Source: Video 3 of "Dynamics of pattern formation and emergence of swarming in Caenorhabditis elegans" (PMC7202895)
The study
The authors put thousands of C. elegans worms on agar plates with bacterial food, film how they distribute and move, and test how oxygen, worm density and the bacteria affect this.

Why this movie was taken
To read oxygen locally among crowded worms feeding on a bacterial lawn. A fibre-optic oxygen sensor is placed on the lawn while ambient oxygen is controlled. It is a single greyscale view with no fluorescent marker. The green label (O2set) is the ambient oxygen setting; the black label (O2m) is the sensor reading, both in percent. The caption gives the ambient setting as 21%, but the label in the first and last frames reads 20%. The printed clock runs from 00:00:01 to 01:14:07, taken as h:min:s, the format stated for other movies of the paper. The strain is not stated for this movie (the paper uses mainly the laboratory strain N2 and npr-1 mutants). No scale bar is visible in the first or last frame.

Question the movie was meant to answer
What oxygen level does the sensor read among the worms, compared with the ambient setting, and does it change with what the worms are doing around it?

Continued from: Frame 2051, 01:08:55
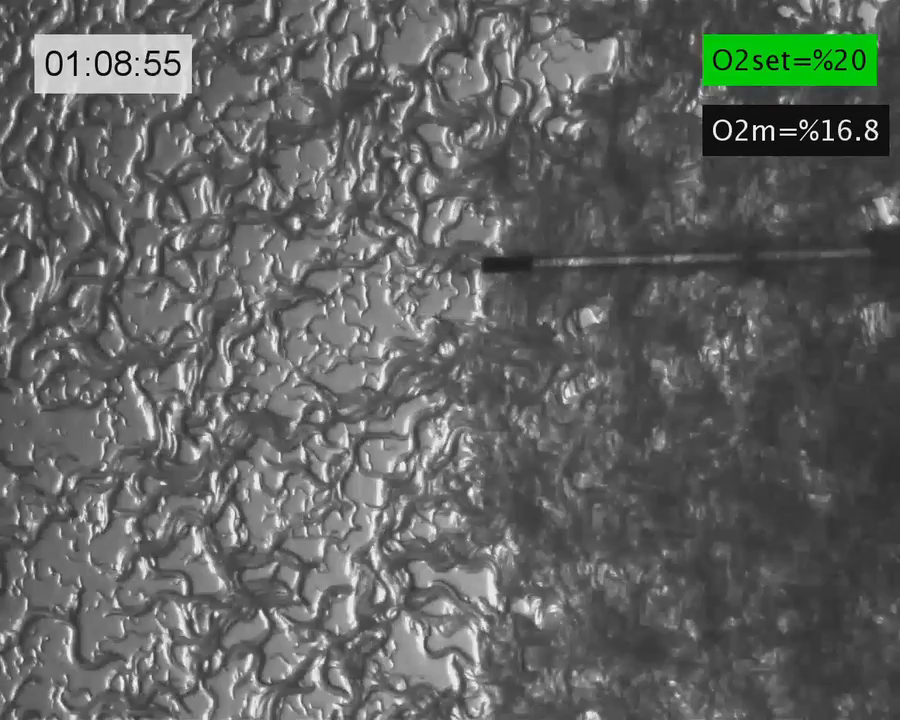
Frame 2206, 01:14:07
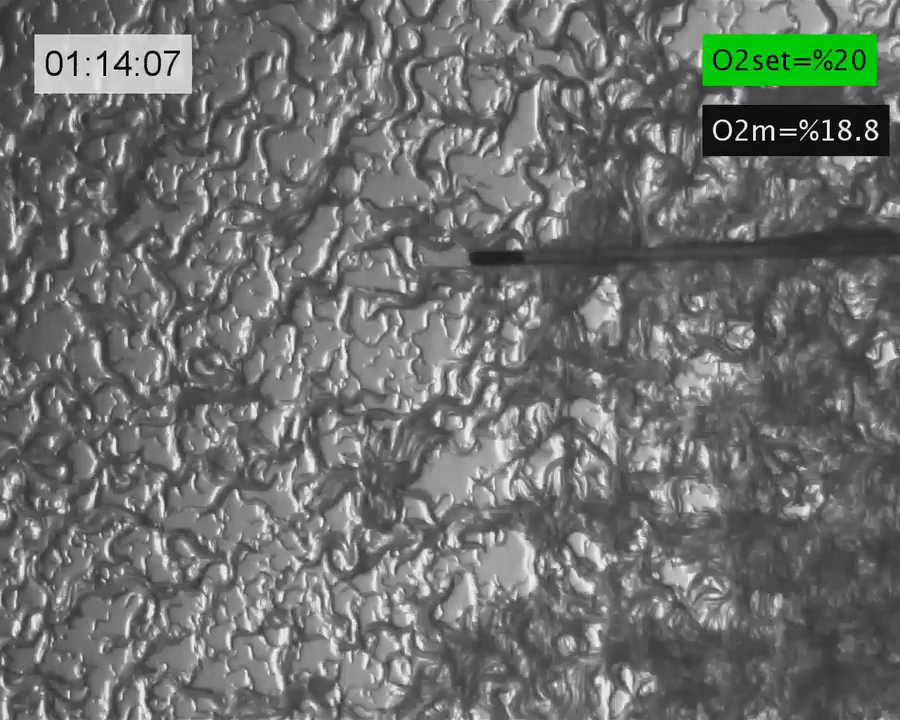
The swarm's rear is breaking up around the probe, and oxygen climbs unevenly back toward its pre-swarm level. Rather than withdrawing as a smooth edge, the pile loosens from within: in the last few minutes, bundles separate around smooth, apparently grazed gaps well past the tip, most clearly below the fibre, while a denser mass persists farther toward the lawn edge. Food exhaustion may be dispersing the worms, or the swarm may be thinning as it moves on. Restored oxygen could also speed worms apart, but none of these is tested.

Recovery is repeatedly interrupted. Oxygen varies between 11.4% and 17.4% until 01:11:31, then falls to 7.4% at 01:11:55 as worms bunch over the tip, and stays below 11% for about half a minute before climbing, with another dip to 10.0%, to 17.6% at 01:13:25. Loose worms at a retreating edge can therefore still halve the oxygen at the tip. The fibre itself starts to shift in the last minute, so the final rise to 18.8% may owe something to its movement.

Even so, 17.6% before most of that movement lies near the readings among sparse worms on uneaten lawn, so the small initial deficit was probably mostly sensor or chamber offset. Many worms still surround the tip in an open network, so near-anoxia seems to require a thick, closed pile.

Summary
Oxygen enters each worm by diffusion, while worms and bacteria consume it, so local oxygen depends on how tightly bodies cover one another. At 00:00:01 worms roamed singly or in loose contacts on a lawn. By 00:11:19 they were joining into cords, and by 00:20:37 into a branched network that spread as the furrowed bacterial layer disappeared between the strands. Immigration from outside the view probably supplied the extra worms. By 00:39:01 a dense sheet had reached the probe, and by 00:43:31 it had engulfed it. Oxygen fell from 17.6% to 5.2% in 24 seconds and reached 0.2% at 00:42:19, rebounded briefly to 10.2%, and stayed at 0.0–0.6% for most of 00:47:25 to 00:59:31, apart from a burst to 1.6%. Meanwhile the swarm's rear withdrew across smooth, apparently grazed ground. As it neared the tip, oxygen flickered up to 6.8%, then jumped from 1.2% to 13.8% in 12 seconds at 01:08:31 and to 16.8% by 01:08:55. It dropped to 7.4% at 01:11:55 before reaching 18.8% at 01:14:07. Food depletion probably drives the swarm onward, as proposed for smaller npr-1 swarms (PMC6522220), while contact or low oxygen may hold it together; this movie tests neither.

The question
The movie answers this clearly for this one location and run. Among scattered or networked worms the sensor mostly reads about 18–19% against a 20% setting (00:11:19, and 18.4% beside the sheet at 00:39:01); much of that deficit is probably offset. Inside the pile it reads near zero (0.2% at 00:50:13), and it recovers as the pile opens (17.6% at 01:13:25, and 18.8% at the end while the fibre was shifting). The reversal excludes drift or a dead sensor. The sinks cannot be split between worms and bacteria: in the study's movies with fluorescent bacteria, worms concentrate bacteria in their bundles and in the leading part of the swarm, while the trailing part shows little signal. Anoxia that lasts until the rear has almost passed the tip therefore suggests that worms alone can suffice, but bacteria were not imaged separately here. The movie does not show whether low oxygen causes the swarming, nor how oxygen varies with depth or strain.

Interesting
First, depletion behaves almost like a switch: dense bundles around the tip lower oxygen only to about 17–18%, yet once bodies pile over it oxygen nearly vanishes within two minutes. Pile thickness and air gaps may matter more than worm number. Fairly confident; test with depth-resolved oxygen profiles at counted densities, with and without killed bacteria.

Second, oxygen rose from 1.4% to 10.2% in 12 seconds while worms still covered the tip, then fell to 0.8% within another 12; similar bursts recurred near the swarm's rear. Moving bodies may ventilate the pile, and individuals may cycle between layers. Moderately confident for ventilation, low for cycling, since sensor disturbance is possible; test with several probes, sparsely labelled worms and paralysed piles.

Third, many short bodies, probably larvae, remained behind the swarm at 00:59:31, although larger worms were present too. Swarming may sort worms by age, or small worms may simply be easier to see on bare ground. Low confidence; test by staging worms at the front, interior and rear, and by mixing labelled larvae and adults.

